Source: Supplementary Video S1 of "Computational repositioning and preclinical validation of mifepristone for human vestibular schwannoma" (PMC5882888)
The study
The authors use gene expression data from patient tumours to pick already approved drugs that might act on vestibular schwannoma, a tumour of Schwann cells of the vestibular nerve. They then test one candidate, mifepristone (a progesterone and glucocorticoid receptor antagonist), on cultured human cells.

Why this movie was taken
It is the vehicle control for a companion movie of cells given 35 µM mifepristone. HEI-193 cells, an immortalised human schwannoma line from an NF2 patient, are in medium with 0.1% DMSO and no drug. Single panel, phase contrast, no fluorescent marker, 10X, IncuCyte S3 live-cell imager. The field is 1.75 x 1.29 mm; scale bar 400 µm. The printed clock runs from 0d 0h 0m to 2d 9h 35m. The supplement states one image every 2 h for 60 h, but the file seems to hold more distinct frames than that interval would give, so rely on the clock. Whether clock zero is the moment of vehicle addition is not stated.

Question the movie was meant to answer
How do the number, shape and coverage of HEI-193 cells behave over about two and a half days in vehicle alone, as a baseline for comparison with drug-treated cells?

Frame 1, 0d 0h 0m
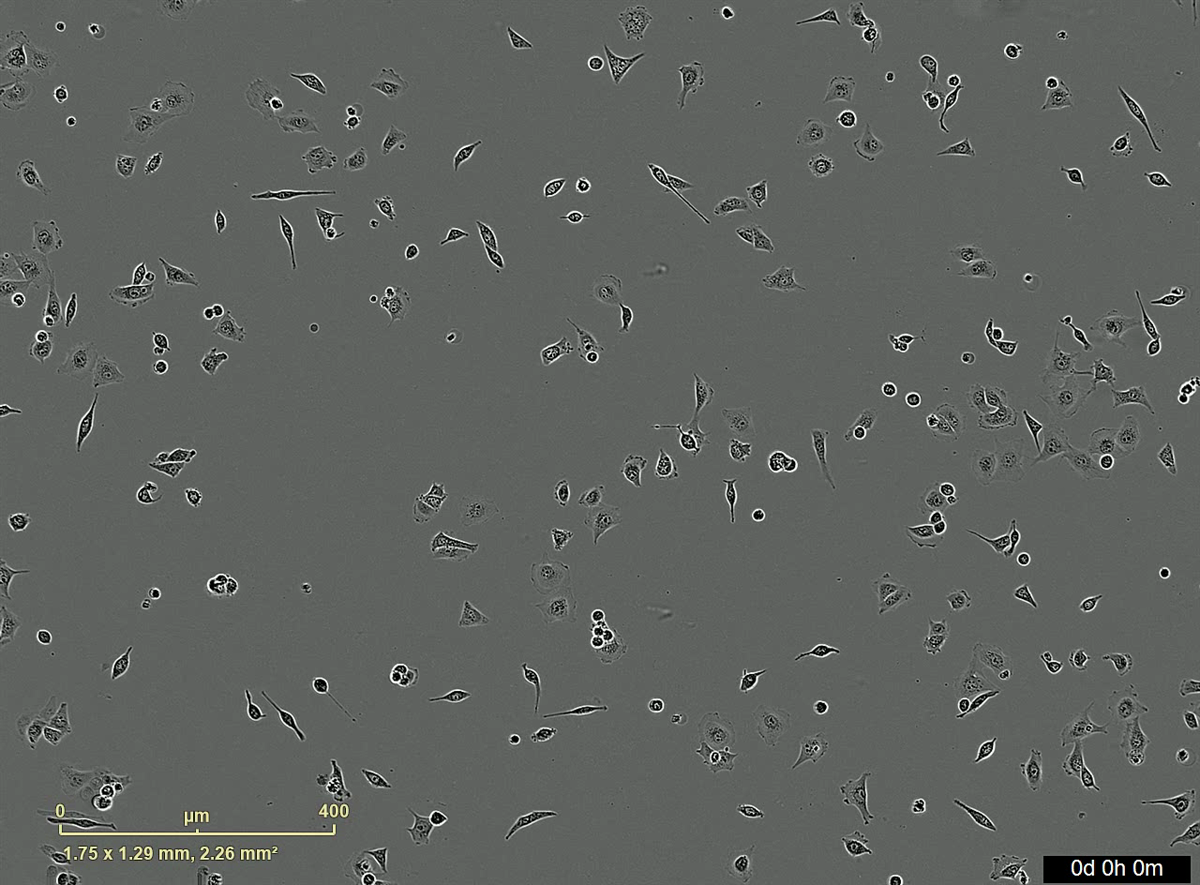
HEI-193 cells are schwannoma cells from an NF2 patient, so their control by merlin, the NF2 product, is compromised. Merlin normally sits beneath the membrane, linking cell contact and adhesion to restraint of Rac/PAK and YAP growth signalling. The line was immortalised with HPV E6/E7, which in other work disables p53 and Rb, so these cells should cycle readily while space and nutrients last. Mifepristone is absent here; with 0.1% DMSO alone, the movie asks how far attachment, migration and division carry the population unaided, the baseline against which drug-induced loss or shape change can be judged.

At clock zero the population is sparse, and most of the substrate is bare. Many cells have already gripped it: some are flattened polygons with thin margins and visible nuclei, while others are narrow spindles with one or two processes, a shape reminiscent of their Schwann lineage. Many others remain compact and round, with the bright phase halo of thick, weakly spread cells. This mixture suggests a recently plated culture still spreading, though some round cells could be in mitosis or dying, which one frame cannot resolve. Pairs and small clusters may be sister cells or cells that settled together. Crowding should not yet limit growth for most cells.

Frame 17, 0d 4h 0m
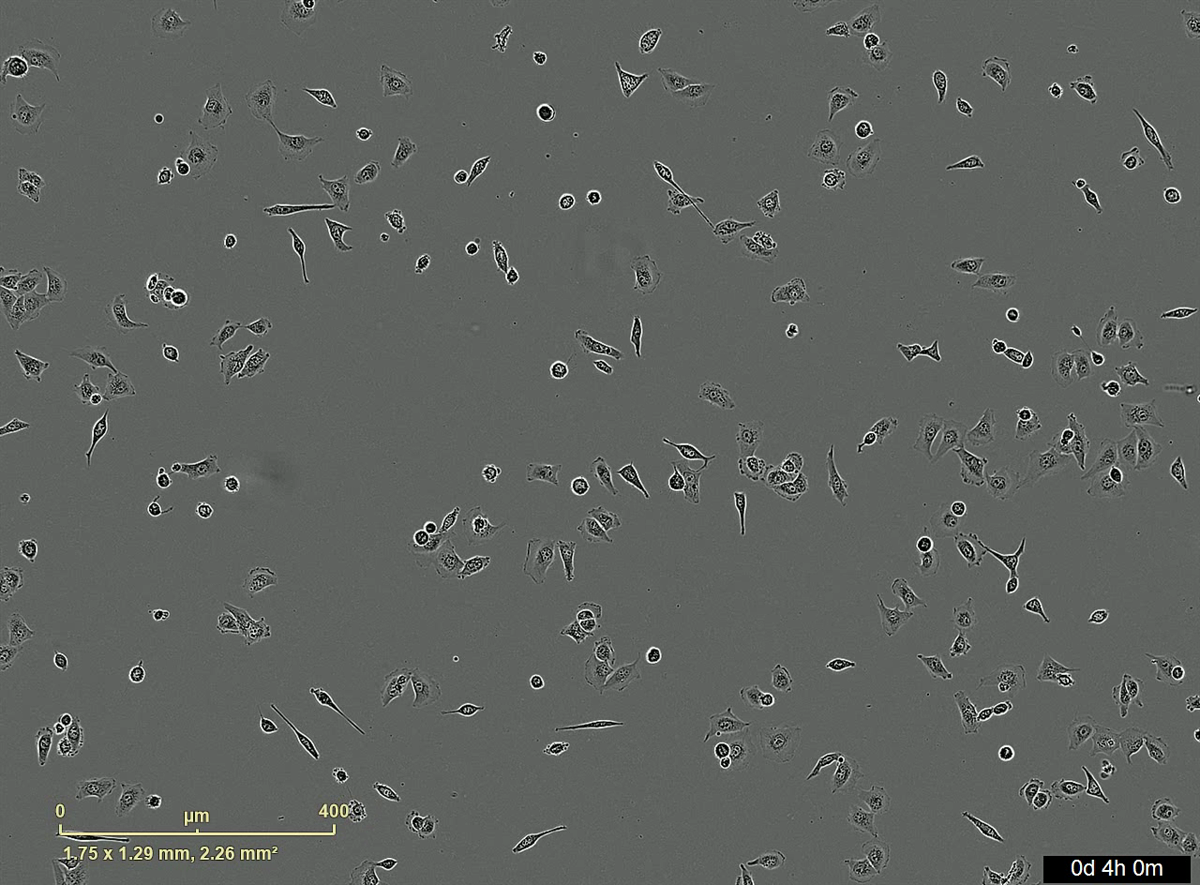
The HEI-193 cells are strengthening their grip on the dish, and a few are already completing division. Two flat cells to the right of centre are large, smooth spheres at 2 h, each with a dense central bar, probably chromosomes aligned at metaphase; by 4 h each is replaced by two flat, touching cells. In the sparse upper-central area another flat cell becomes a touching pair by 2 h and two spread cells by 4 h. Mitotic rounding, cleavage and respreading can therefore fit within about 4 h, and not every round cell is merely unattached.

Spreading continues alongside. Two tight clusters of round cells loosen by 2 h and become flattened, polygonal neighbours by 4 h, probably as integrin adhesions mature and actin pushes out thin margins. Other round cells persist, so attachment remains uneven.

Motility differs with shape. Broad, thin-edged cells leave and regroup over tens of micrometres, probably through Rac-driven protrusion, which weak merlin control would favour, whereas many long spindles barely move beyond a small shift shared by the whole field. Shape is also reversible: one round cell with a long process becomes a spindle along it, while a neighbouring spindle becomes compact.

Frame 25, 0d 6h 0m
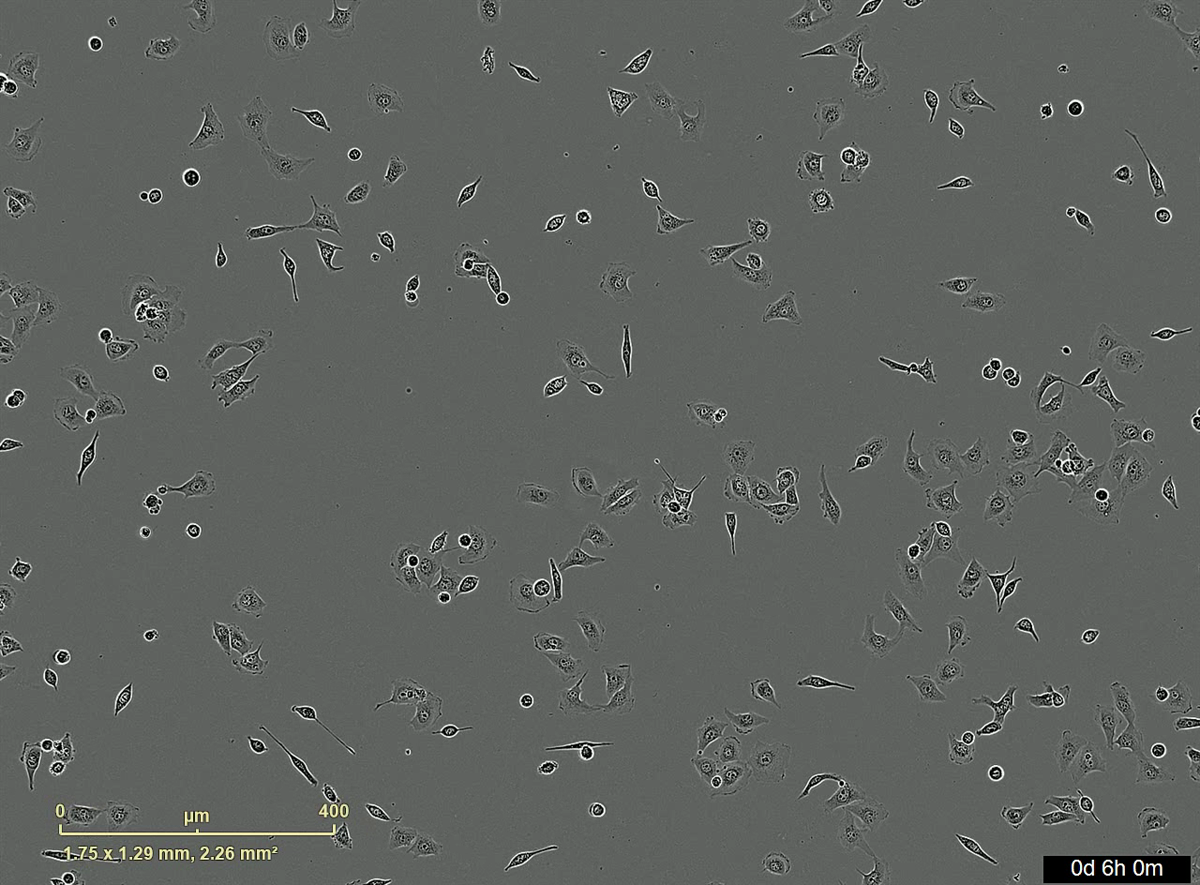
The HEI-193 population is mainly converting loose attachment into broad adhesion, while single cells go on entering mitosis. At left, a compact knot of round cells now sits amid a flat island with wide, thin margins, and near the upper centre a round cell beside a spindle gives way to broad cells. Spreading over 2 h fits actin-driven protrusion on maturing integrin adhesions, with weak merlin restraint of Rac possibly helping.

In the upper left, a cell that was flat at 4 h is now a large, smooth sphere, which fits mitotic rounding better than failed attachment. The two sister pairs formed to the right of centre are still neighbours, spreading further.

Contact has not yet made most cells disperse. Four left-centre neighbours stay close, one pair joined by a narrow bridge, and a spindle remains linked to its polygonal neighbour as its body shortens. Weak cadherin contacts could hold them, but unretracted processes would look similar.

Some round cells remain, several over flat neighbours, and a few isolated ones have left their earlier sites by drifting, moving or spreading. One left-side cell has a cluster of blebs, suggestive of death but unproven. Divisions are still too few to change the sparse population visibly.

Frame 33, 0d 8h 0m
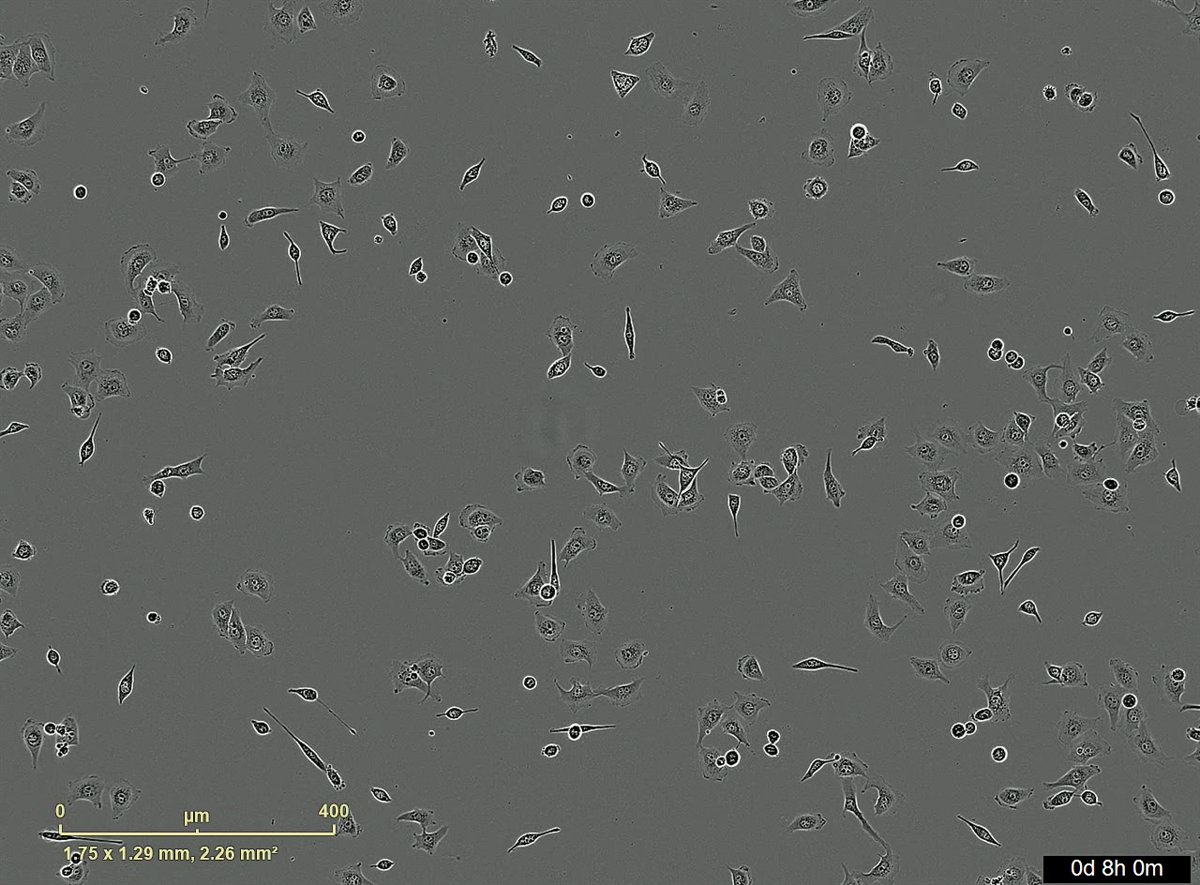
HEI-193 cells keep dividing one by one while others spread. The clearest case is near the upper left, where a cell that was flat at 4 h and a smooth sphere at 6 h is now two polygonal cells joined by a process, as sisters respreading would be. In the central island, one flat cell gives way to two small, compact, touching cells, and a flat cell in the lower-right-of-centre cluster is likewise replaced by a round pair. Mitotic rounding and cleavage typically take about an hour, so cleavage itself falls between frames. Other round cells persist for hours without dividing or flattening, so they are more likely poorly attached, arrested or dying than in normal mitosis.

Contacts are proving temporary: the bridged left-centre pair has parted, and the spindle linked to its polygonal neighbour has come free. Protrusion and traction probably overcome weak junctions, so single cells can leave a group as easily as they join it.

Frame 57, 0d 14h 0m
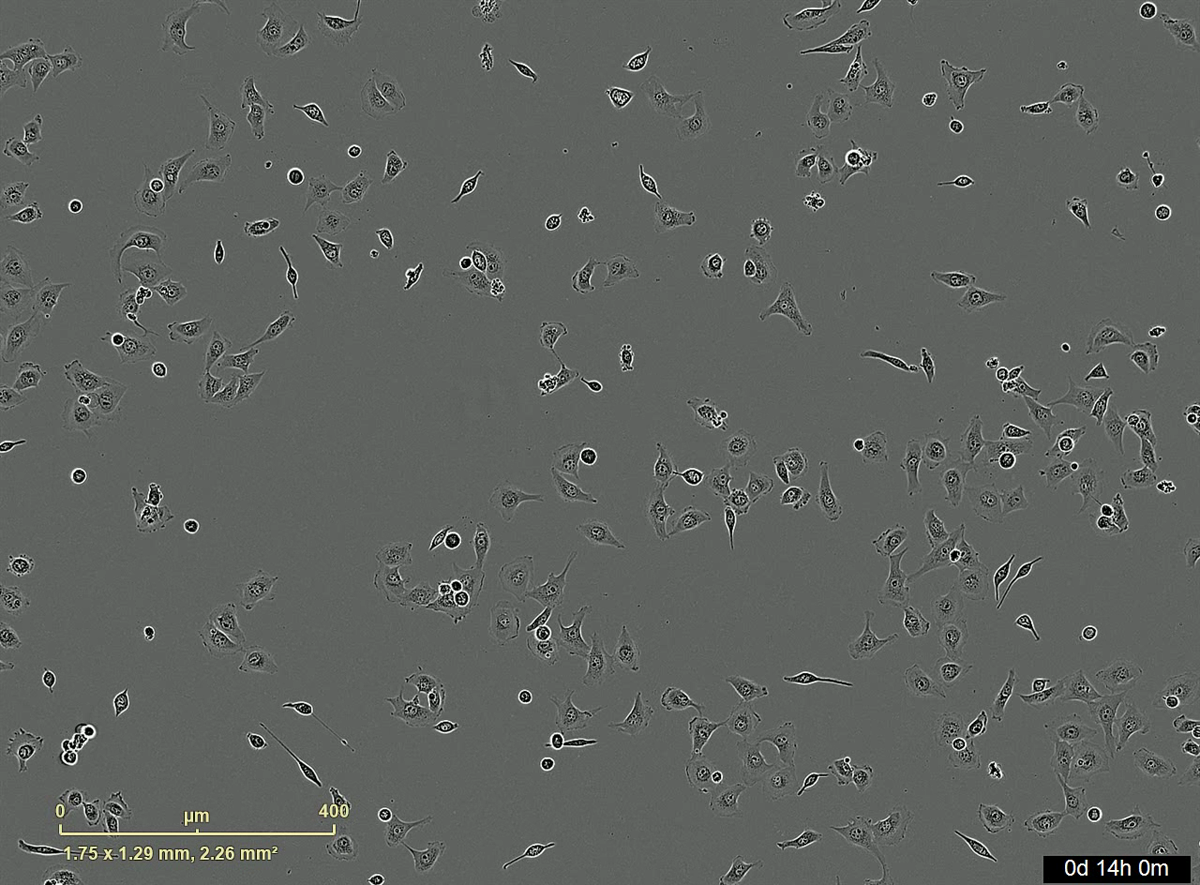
HEI-193 cells are now dividing and dying side by side, even without drug. The clearest division is in the sparse upper-central area: one flat cell, still single at 10 h, has become two compact touching cells by 12 h and two spread, separating cells by 14 h. The daughters have therefore rebuilt adhesions and begun moving apart within about 2 h of being seen as a pair, strengthening the case for proliferation.

Nearby, a smooth round cell becomes a knot of blebs by 10 h and stays that way, as does a cell to its right. A long spindle shortens by 12 h and is knobbly by 14 h. Persistent blebbing suggests apoptosis, which can proceed without p53; plating stress or failed attachment is a plausible trigger, but DMSO cannot be excluded without untreated cells. Two neighbours round up together by 12 h, then give flat cells beside a blebbed mass, so division and death are hard to separate there. Any net gain looks modest, and substrate remains plentiful.

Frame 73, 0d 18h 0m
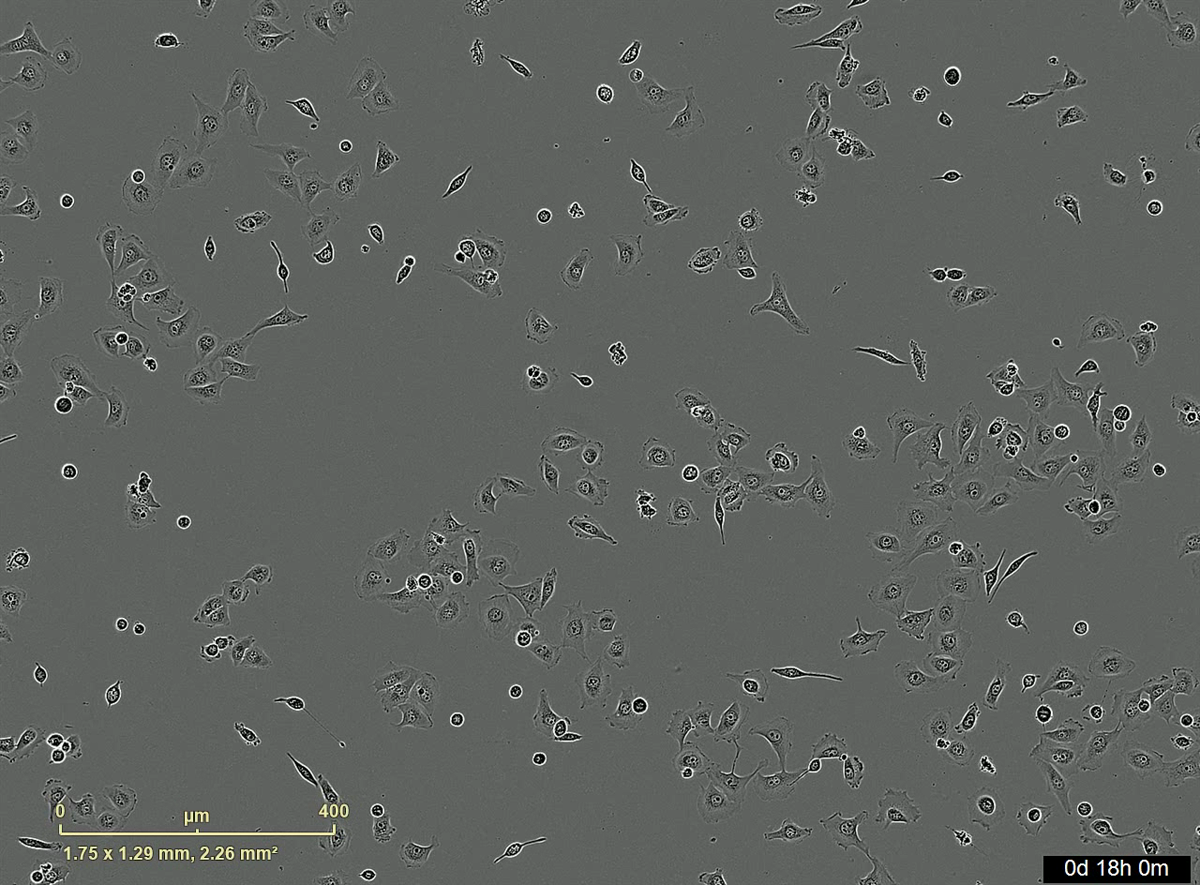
Proliferation is now the clearest process, and one small colony doubles outright. Below the left-hand cells, an isolated group of four flat neighbours, assembled from a tight cluster at the start, has one member rounded with a central bar by 16 h and numbers eight by 18 h, six already flattening and one pair still round. Near-synchrony fits close relatives, which often share cycle length, though the group could also have been seeded as a clump.

In the central region, one flat cell at the island's upper edge is round by 16 h and two small facing cells by 18 h, and another toward the lower right follows the same order. In the row of flat cells between them, one is a round touching pair by 16 h and two spread, separate cells by 18 h.

This order fits mitotic rounding, in which adhesions shrink and Rho-driven cortical tension rises, followed by daughter spreading. E7 inactivation of Rb probably eases cell-cycle entry. Daughters settle nearby, so islands grow locally.

Several round or blebbed cells stay unchanged, so loss continues. One flat cell becomes a blebbed, two-lobed mass by 18 h, either late cytokinesis or death.

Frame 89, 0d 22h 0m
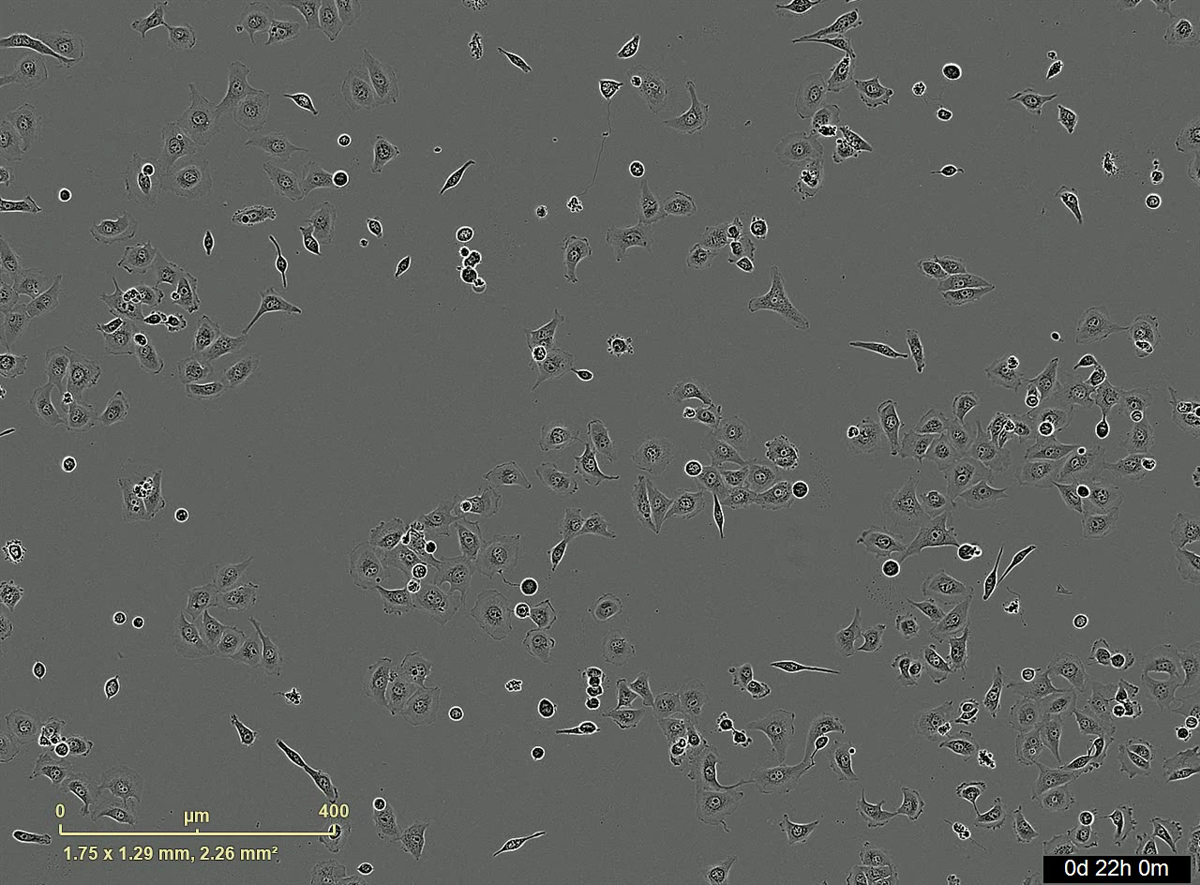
HEI-193 cells are now dividing in several places, and one uncertain case is settled: the blebbed, two-lobed mass of 18 h gives two flat, touching cells by 20 h, so it was late cytokinesis, not death. Blebs relieve cortical pressure as a cell cleaves, so blebbing alone does not identify a dying cell; persistence makes death likelier without proving it.

Mitotic entry also shows more clearly. The flat cell at the right end of the central row is a smooth sphere at 22 h, ringed on one side by dots over its former footprint, probably remnants of adhesions and retraction fibres. Another rounded cell stays tethered to a flat neighbour by a beaded strand. In other cells such fibres position the spindle and guide daughters back over the mother's footprint (PMC7614879). Below, a sphere with a central bar and a flat neighbour at 20 h give way to a stack of four small round cells, probably two divisions, though cleavage was not captured. To the right of centre, a round pair has flattened beside its neighbours.

Loss continues: one long-rounded cell becomes lobed by 22 h, probably apoptotic. Gain now seems to exceed loss, with ample bare substrate.

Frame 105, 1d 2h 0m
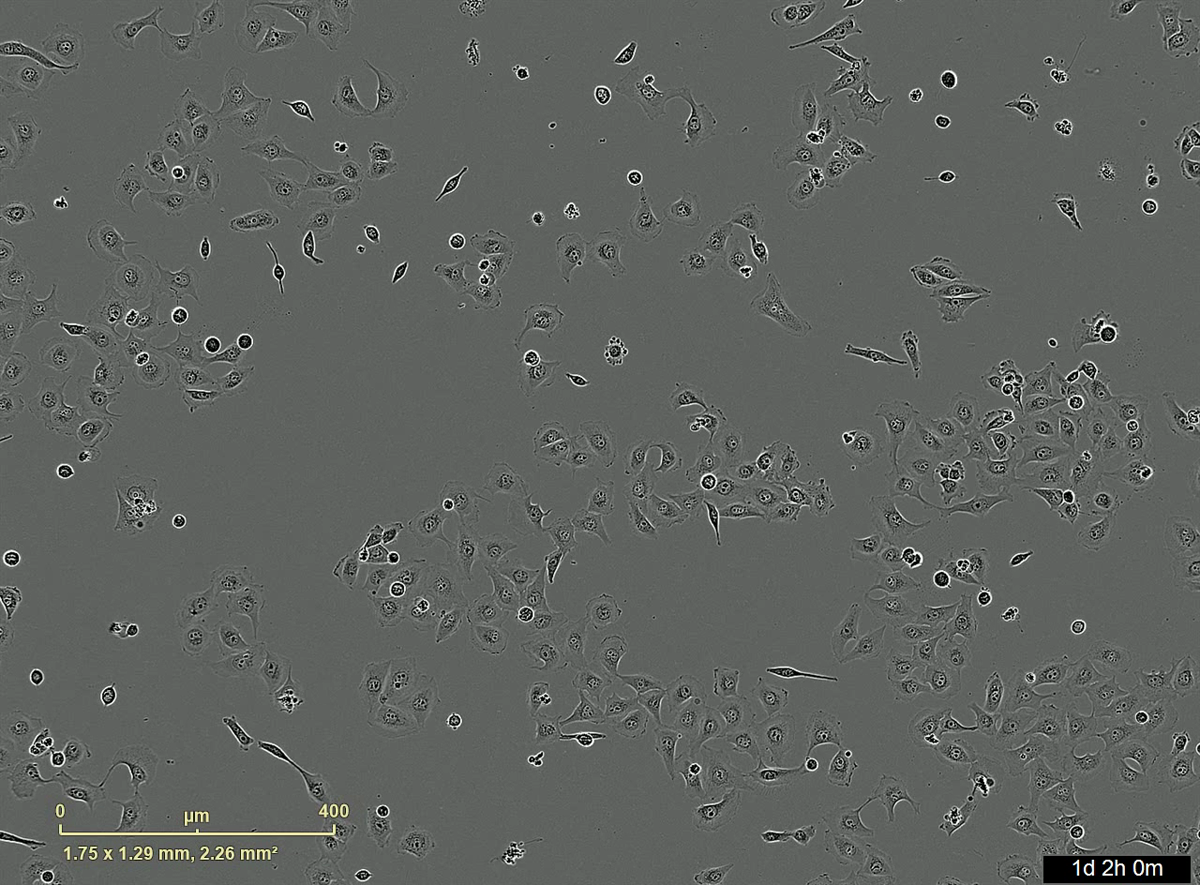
Proliferation is now turning into coverage, as HEI-193 daughters flatten side by side and begin to bridge separate islands. The dot-ringed sphere at the central row's right end has given way to two flat, ruffled cells by 24 h, supporting mitotic rounding. A second sphere farther right is likewise replaced by small polygonal cells, and the stack of four near the lower centre has spread. By 26 h these and other spread cells join the central island to the lower patch, probably through both migration and division. Renewed Rac-driven protrusion would explain how quickly the daughters flatten.

A chain of round cells in the upper left-centre also becomes a flat cluster by 24 h. Flat cells occupied that site at 20 h, so this is probably post-mitotic respreading rather than delayed attachment, although some round members remain on top.

Spindles meet different fates. One near the bottom centre becomes a blebbed knot by 24 h, and another at upper right by 26 h, probably dying, while one right of centre is replaced by a smooth sphere, perhaps entering mitosis or detaching. Net growth continues, mostly around islands, with wide bare areas between.

